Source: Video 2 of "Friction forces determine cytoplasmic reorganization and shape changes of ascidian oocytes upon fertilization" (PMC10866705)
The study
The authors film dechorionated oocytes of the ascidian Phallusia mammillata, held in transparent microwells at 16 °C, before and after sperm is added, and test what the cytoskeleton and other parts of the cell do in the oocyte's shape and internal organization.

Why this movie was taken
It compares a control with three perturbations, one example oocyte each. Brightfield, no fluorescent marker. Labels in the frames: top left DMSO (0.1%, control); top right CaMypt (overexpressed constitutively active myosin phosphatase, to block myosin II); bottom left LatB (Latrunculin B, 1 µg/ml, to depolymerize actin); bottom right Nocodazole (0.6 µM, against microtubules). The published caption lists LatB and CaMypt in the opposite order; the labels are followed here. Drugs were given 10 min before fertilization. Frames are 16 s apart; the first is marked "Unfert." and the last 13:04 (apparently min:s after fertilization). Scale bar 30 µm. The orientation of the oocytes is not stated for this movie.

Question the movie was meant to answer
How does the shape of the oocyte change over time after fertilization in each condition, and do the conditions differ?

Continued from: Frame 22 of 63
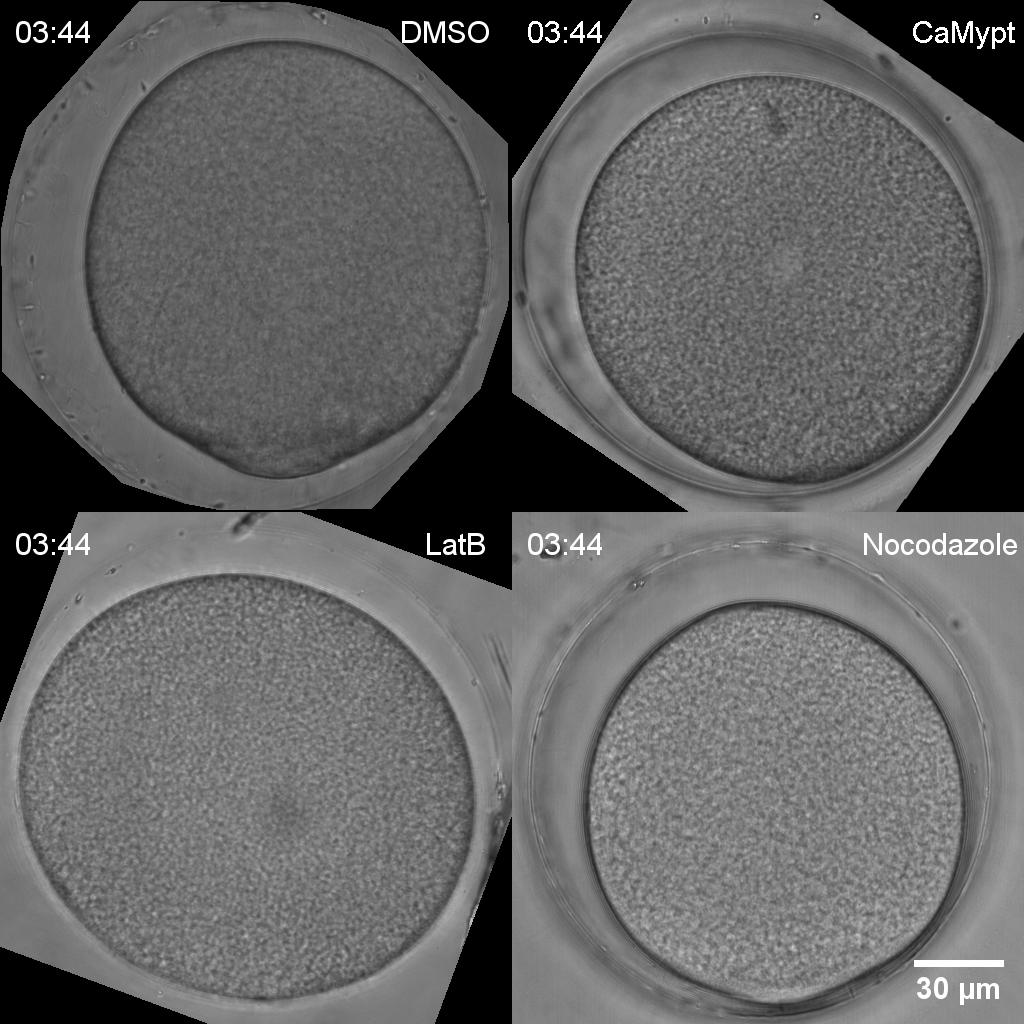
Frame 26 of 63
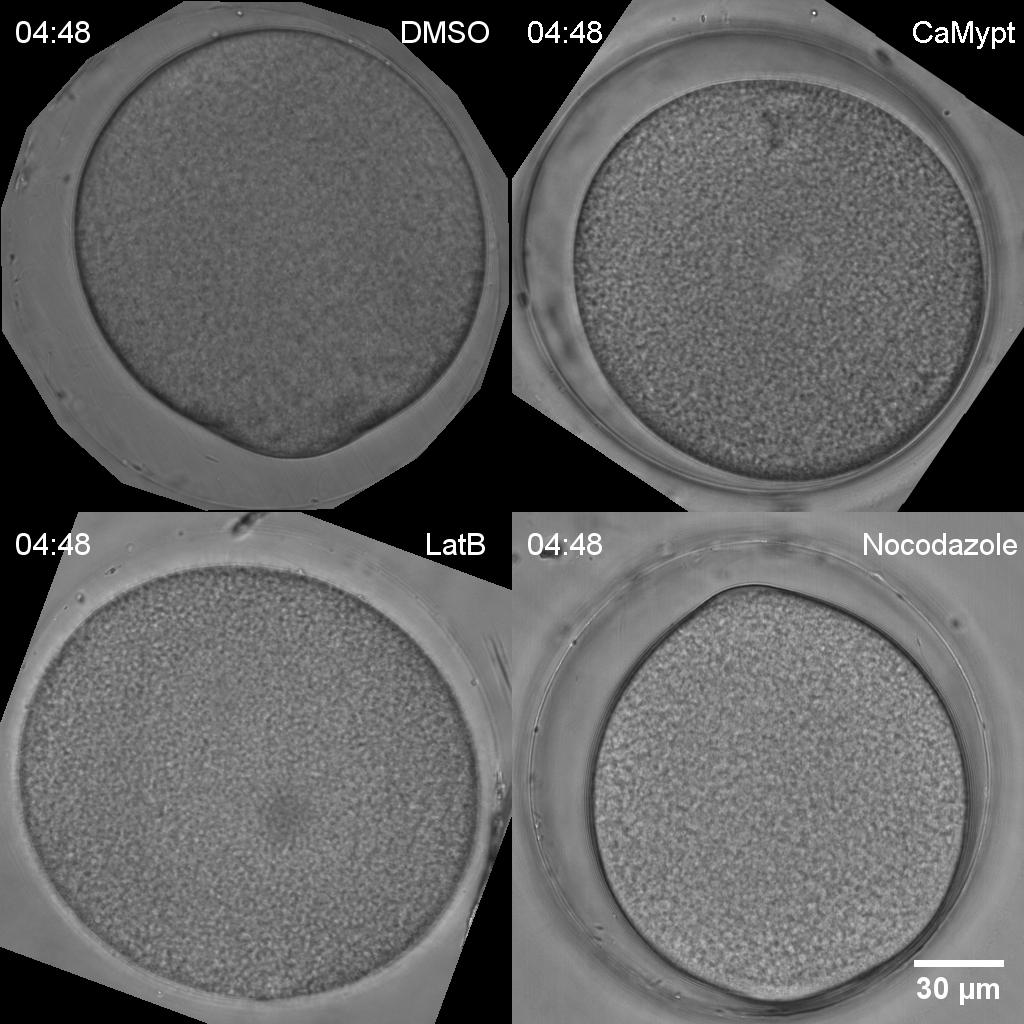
The control oocyte now holds its contraction pole instead of lengthening further. The bulge persists but broadens, and the cell becomes slightly shorter and wider. Dark bands thicken at the two shoulders while the margin over the tip stays thin. Actomyosin has probably gathered around the pole, with its tension holding the softer, less contracted tip in a bulge, although the dark material could also be myoplasm carried along with the cortex.

The nocodazole oocyte forms a second bulge, opposite its wall-facing tip. Its length rises steadily from about 7% to 11% greater than its width as the flanks beside the end facing open fluid straighten. Because the first tip is probably the vegetal pole, this bulge probably lies near the animal pole, where the meiotic chromosomes should be. In mouse eggs, the cortical cap over the chromosomes still protrudes after nocodazole removes the spindle (PMC3179692), so chromatin signalling to the cortex is a plausible cause here. Without a DNA or actin marker, cytoplasm squeezed out by contraction at the other end remains possible.

The CaMypt oocyte remains nearly round and the LatB oocyte smooth and broad. Neither builds a pole, consistent with focusing needing both myosin activity and actin filaments.

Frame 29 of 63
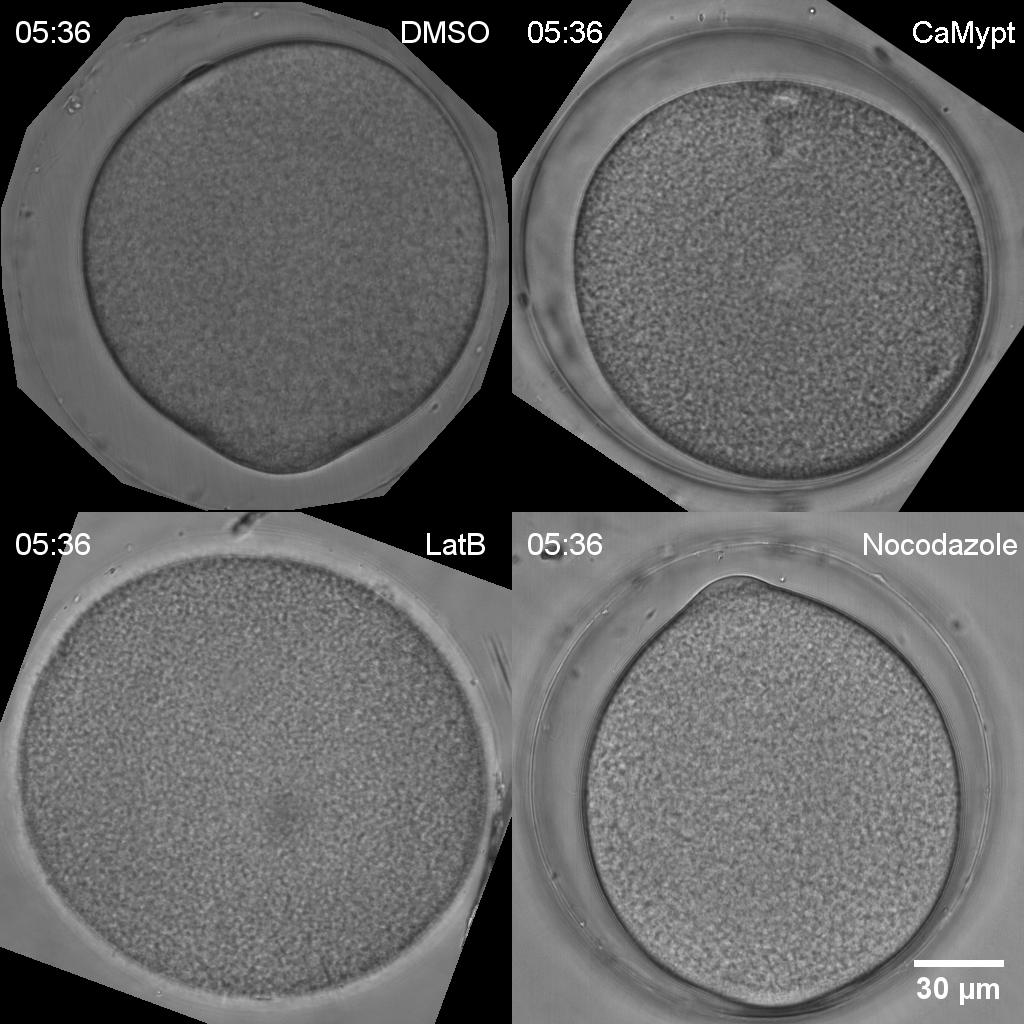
The control's contraction pole tightens further. After little change until 05:04, its flanks straighten and turn slightly hollow by 05:36, leaving a narrower tip, so its earlier broadening was a pause. Dark material now sits more within the tip than at the shoulders, perhaps cortex and myoplasm converging.

Toward the opposite end, the control's margin flattens beside a small dark sliver from 05:20. This could be early polar body formation near the animal pole, but its off-axis position also fits an attached particle.

The nocodazole oocyte's second bulge grows, raising elongation from about 11% to roughly 15%, and one shoulder becomes concave, while its wall-facing pole stays tapered. The bulge is much broader than the control's sliver, which would fit a wide cortical cap that no spindle is confining, although this is a guess.

In the CaMypt oocyte, a bright sliver appears beside the dark patch by 05:04, so that patch may mark the meiotic spindle region, though a surface fold is equally possible. It lies opposite the place where the lobes formed, which would put those lobes near the vegetal pole.

The CaMypt and LatB oocytes still build no pole.

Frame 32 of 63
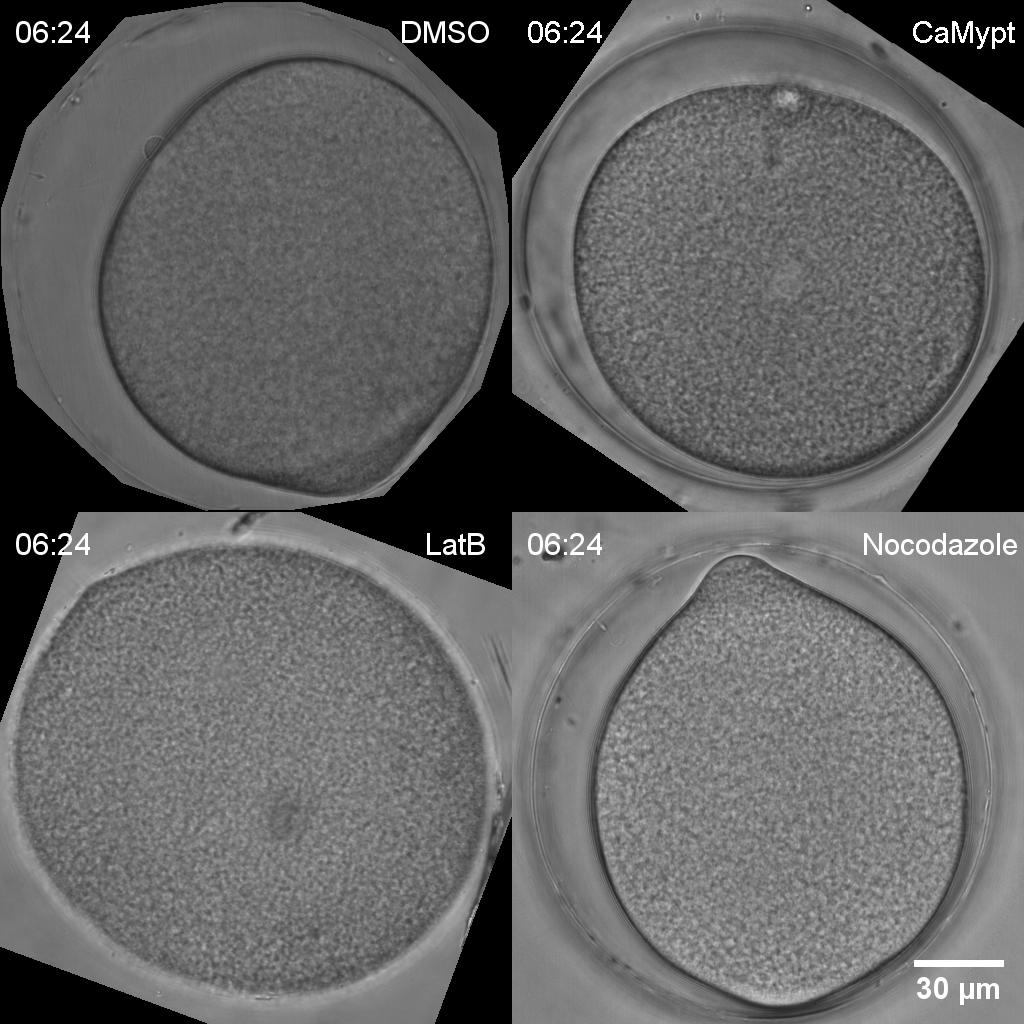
The control oocyte is now probably extruding its first polar body while it holds its contraction pole. The dark sliver noted earlier becomes a small, clear bud rising from the surface by 06:08. Bud and pole swing the same way by roughly 20° and stay about 150° apart, so the whole cell has turned and the bud is attached. This makes a loose particle unlikely, although only its fate can confirm a polar body. The pole stays drawn out, with dark material inside it, but now lies close to the well edge.

The CaMypt oocyte's sliver rounds into a bright bead beside the dark patch, perhaps also a polar body forming despite reduced myosin activity.

The nocodazole oocyte's second bulge becomes a steep cone: elongation rises to about 21%, and both shoulders hollow. It grows while the control buds its polar body and lies opposite the wall-facing pole, so it is probably an outsized attempt at the same outpocketing. No small bud pinches off, as expected if a spindle is needed to complete one.

The LatB oocyte builds no pole. The faint dark patch off its centre, present since before fertilization, looks slightly darker; it hardly moves relative to the well when the cell drifts, so it may be a well or optical feature rather than part of the cell. One shoulder turns slightly angular, perhaps from wall contact.

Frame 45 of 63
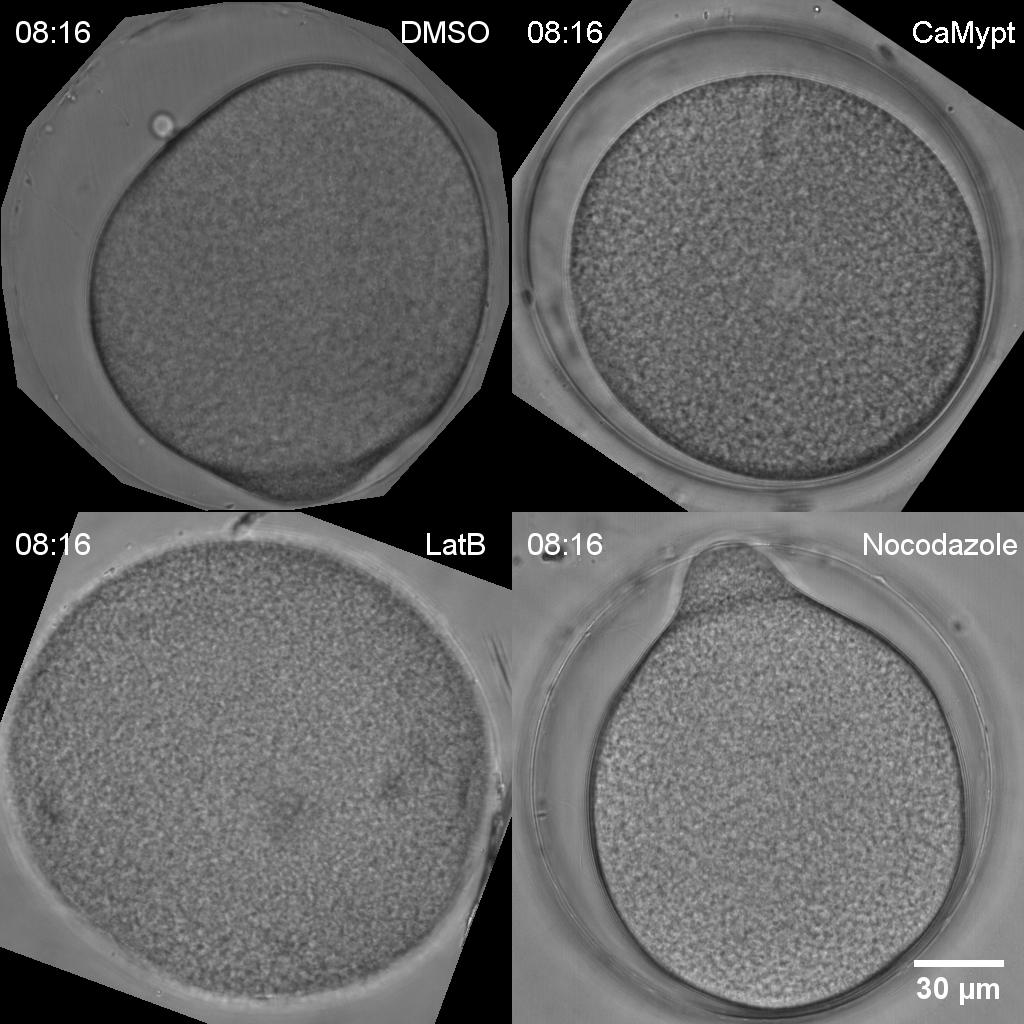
The control oocyte has now extruded its first polar body, as its bud becomes a round bead outside the surface by 06:56 and the flank beneath flattens. At the other end, its contraction pole persists as a broad cap. Dark material spreads across the base of the cap, consistent with myoplasm gathering there.

The nocodazole oocyte pushes its second bulge into a large, necked protrusion, raising elongation from about 21% to 26%. The movie's label at 08:00 places the contraction pole at the opposite, wall-facing end, so the protrusion lies at the animal side. It is probably a giant, unfinished polar body outpocketing driven by the unsegregated chromosomes. A dark boundary separates its contents from the yolk, so yolk is largely kept out, although no marker shows what fills it. The labelled pole still tapers but is losing its sharp tip and holds no visible cap like the control's.

The CaMypt oocyte's bright bead flattens and is gone by 08:16, while the dark streak beneath remains. My tentative polar body now looks more like a failed extrusion, as expected with weak myosin, though it could have left focus.

The LatB oocyte builds no pole, but its outline has broadened, and further dark patches appear by 08:00, possibly sperm-derived structures or myoplasm clumps.

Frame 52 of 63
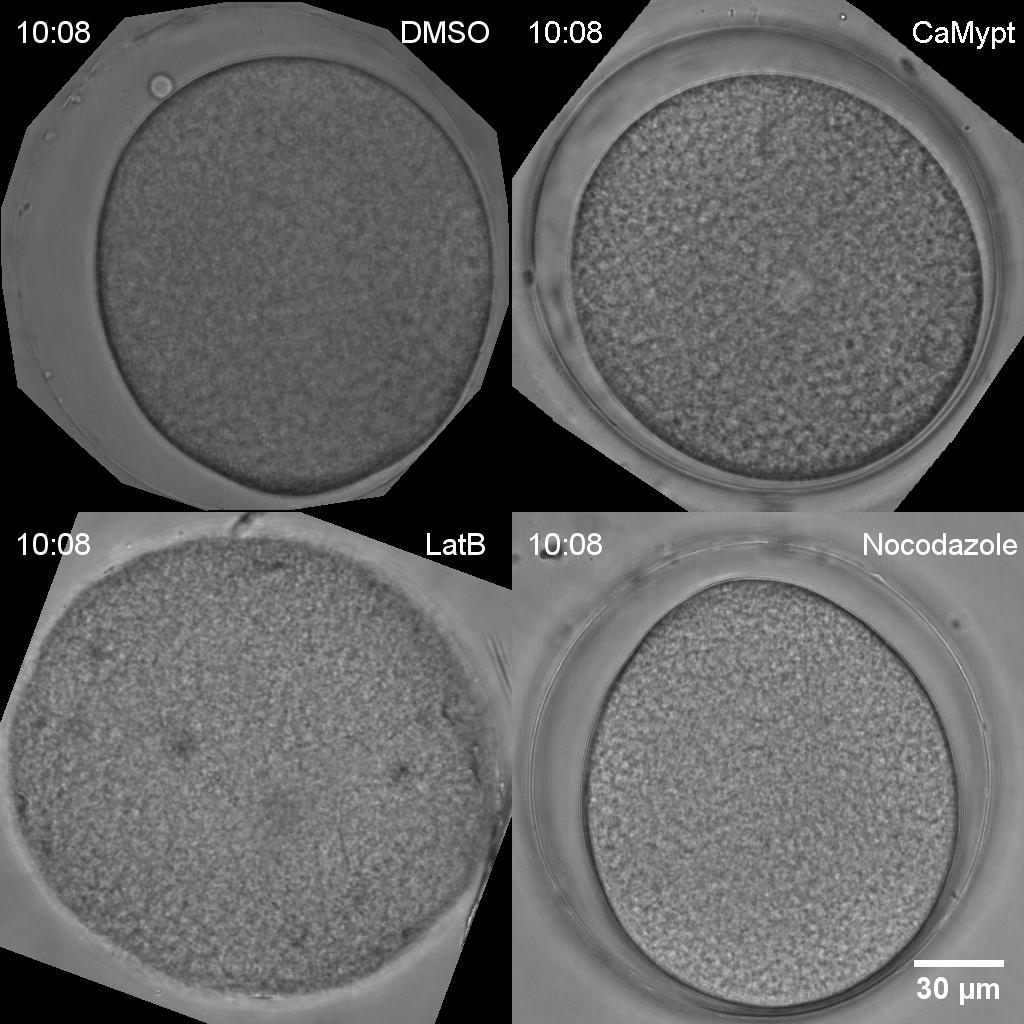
The control oocyte takes its contraction pole back in, probably as tension around it relaxes and lets the cortex and its contents spread out again. The pole lasts until 08:48 and has lost most of its hollow shoulders by 09:20; its dark cap thins into the margin, leaving a gently tapered cell. The control's bead stays outside while the pole vanishes, strengthening its identity as a polar body.

The nocodazole oocyte takes back its animal-side protrusion over the same minute. The protrusion broadens into a dome, then disappears with its dark inner boundary, dropping elongation from about 26% to 15%. Nothing is left outside, so no polar body was cut off: the cortex could push out without drug-sensitive microtubules, but division failed, as expected without a spindle to guide the furrow. Its labelled pole at the wall has also softened to a gentle taper. The shared timing of control pole and nocodazole protrusion hints at a common meiotic or calcium clock, although one cell each cannot show it.

The CaMypt oocyte remains round. In LatB, more dark foci appear, some beside small dents; sperm-entry sites or clumped cortical material could explain them. Its margin is thus no longer quite smooth, but no pole forms.

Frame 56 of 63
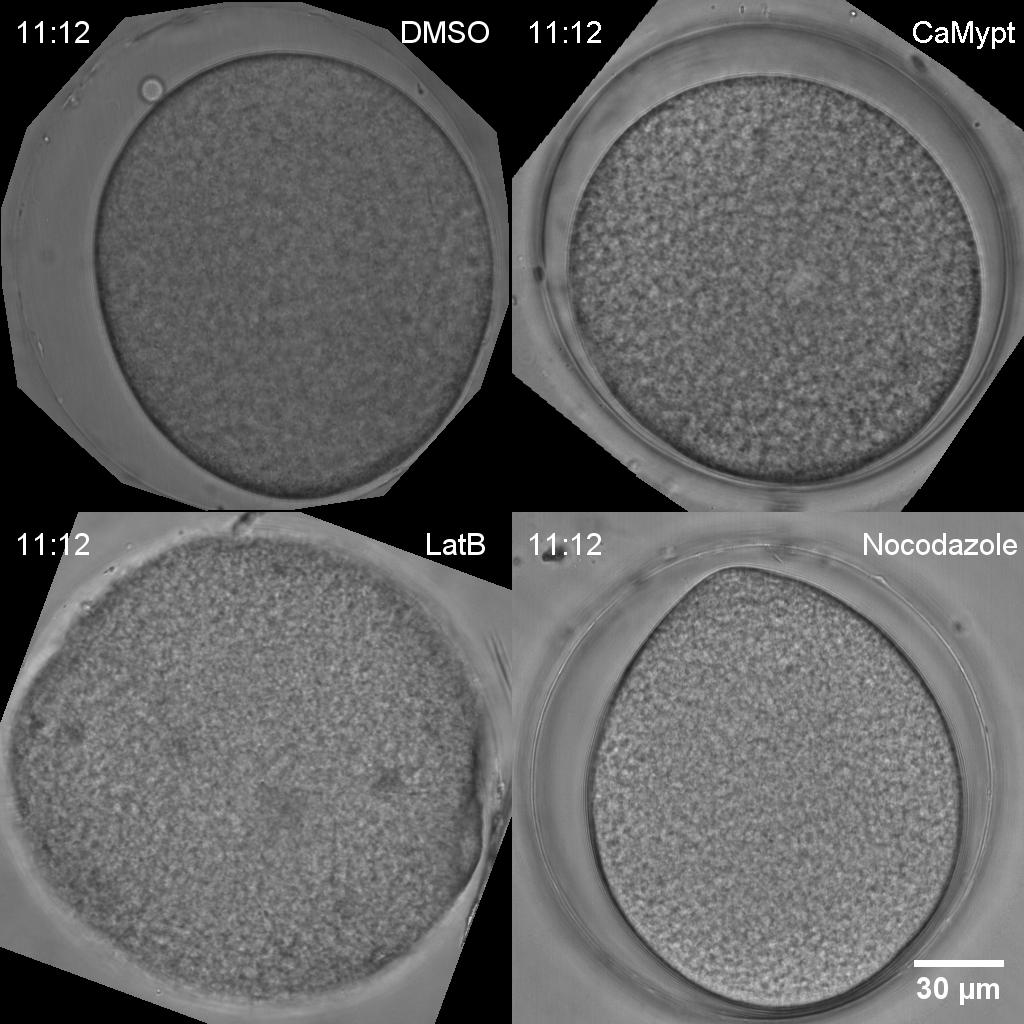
The nocodazole oocyte bulges again at its animal side, where the protrusion had been resorbed. That end sharpens slightly at 10:24, rounds off by 10:56, then narrows abruptly at 11:12 as both flanks straighten, raising elongation from about 15% to 19%. The cortex over the chromosomes may be trying to push out again, or a contraction over the rest of the cell may be driving cytoplasm toward a still soft region. In other work, ascidian eggs show repeated calcium waves during meiosis, a possible trigger, but one clear event cannot establish a rhythm. It does not need drug-sensitive microtubules.

The control oocyte lengthens slightly, from about 9% to 12% by 10:40, with its polar body outside, but shows no comparable sharpening. A weak second contraction along the same axis could explain this, so the nocodazole cell's late lengthening may partly be a normal step. The CaMypt oocyte stays round.

The LatB oocyte deforms more: a notch in one flank widens into a broad, dark-edged hollow, while the opposite flank flattens and a dark interior focus fades. Its weakened surface may be folding, or residual actin or microtubules could pull locally. These scattered dents still do not form a contraction pole.

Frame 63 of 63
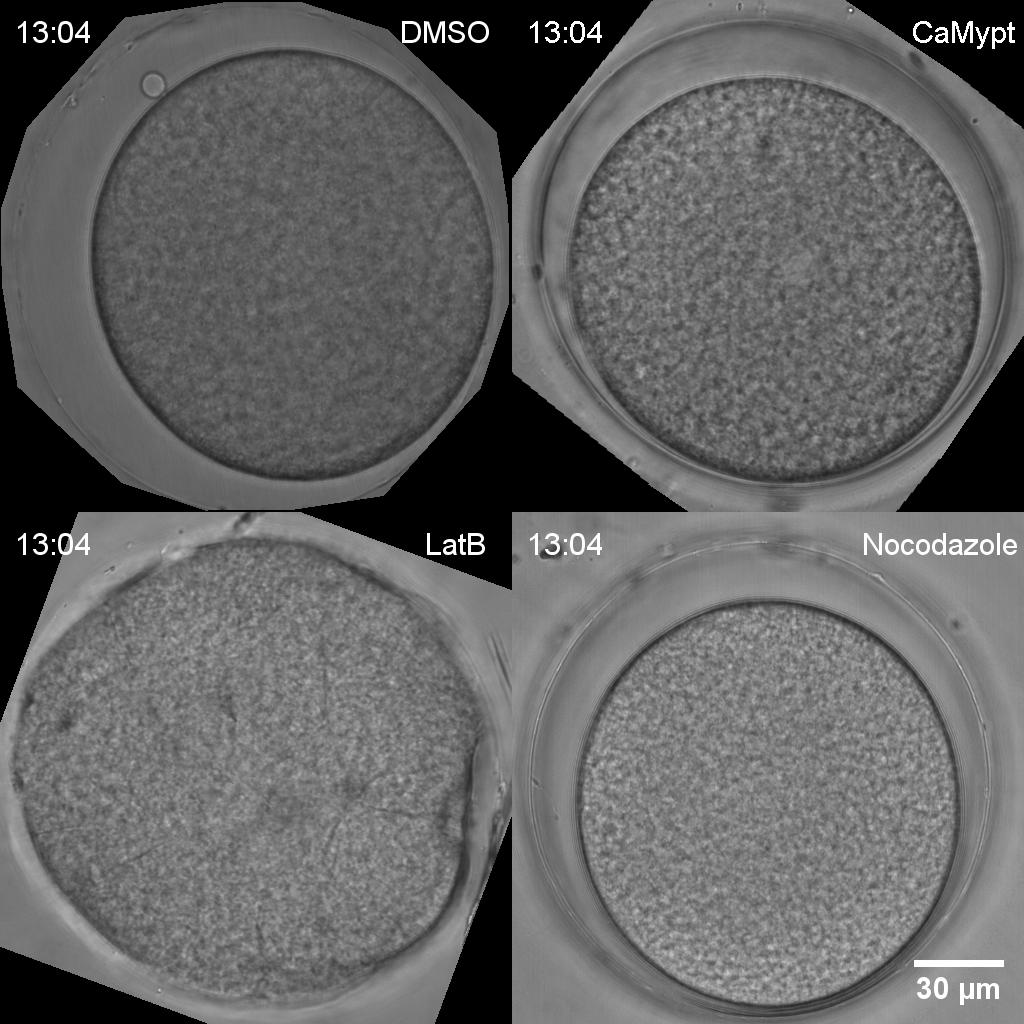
The control and nocodazole oocytes relax towards round, ending this round of contraction. The control's taper softens, dropping elongation from about 12% to 8%, while its polar body stays outside. The nocodazole oocyte loses its pointed animal end within 16 s, falling from 19% to about 11%, then wavers between 8% and 11% before reaching about 7% at 13:04, close to its resting shape. The sharpening was therefore very brief; a renewed outpocketing is less certain, since the tapered end may also have tilted out of focus. No polar body appears.

The CaMypt oocyte stays round; the dark streak near its margin, faint for several minutes, becomes more distinct again without a polar body, supporting failed extrusion.

The LatB oocyte wrinkles: thin creases spread inward from the hollowed flank and beside dark foci. A slack surface is probably being pulled locally, perhaps by microtubules around sperm-derived structures or by residual actin.

Across these single examples, pole formation appears to need actin filaments and myosin activity, but not drug-sensitive microtubules. Losing microtubules instead coincides with a large animal-side protrusion that never became a polar body.

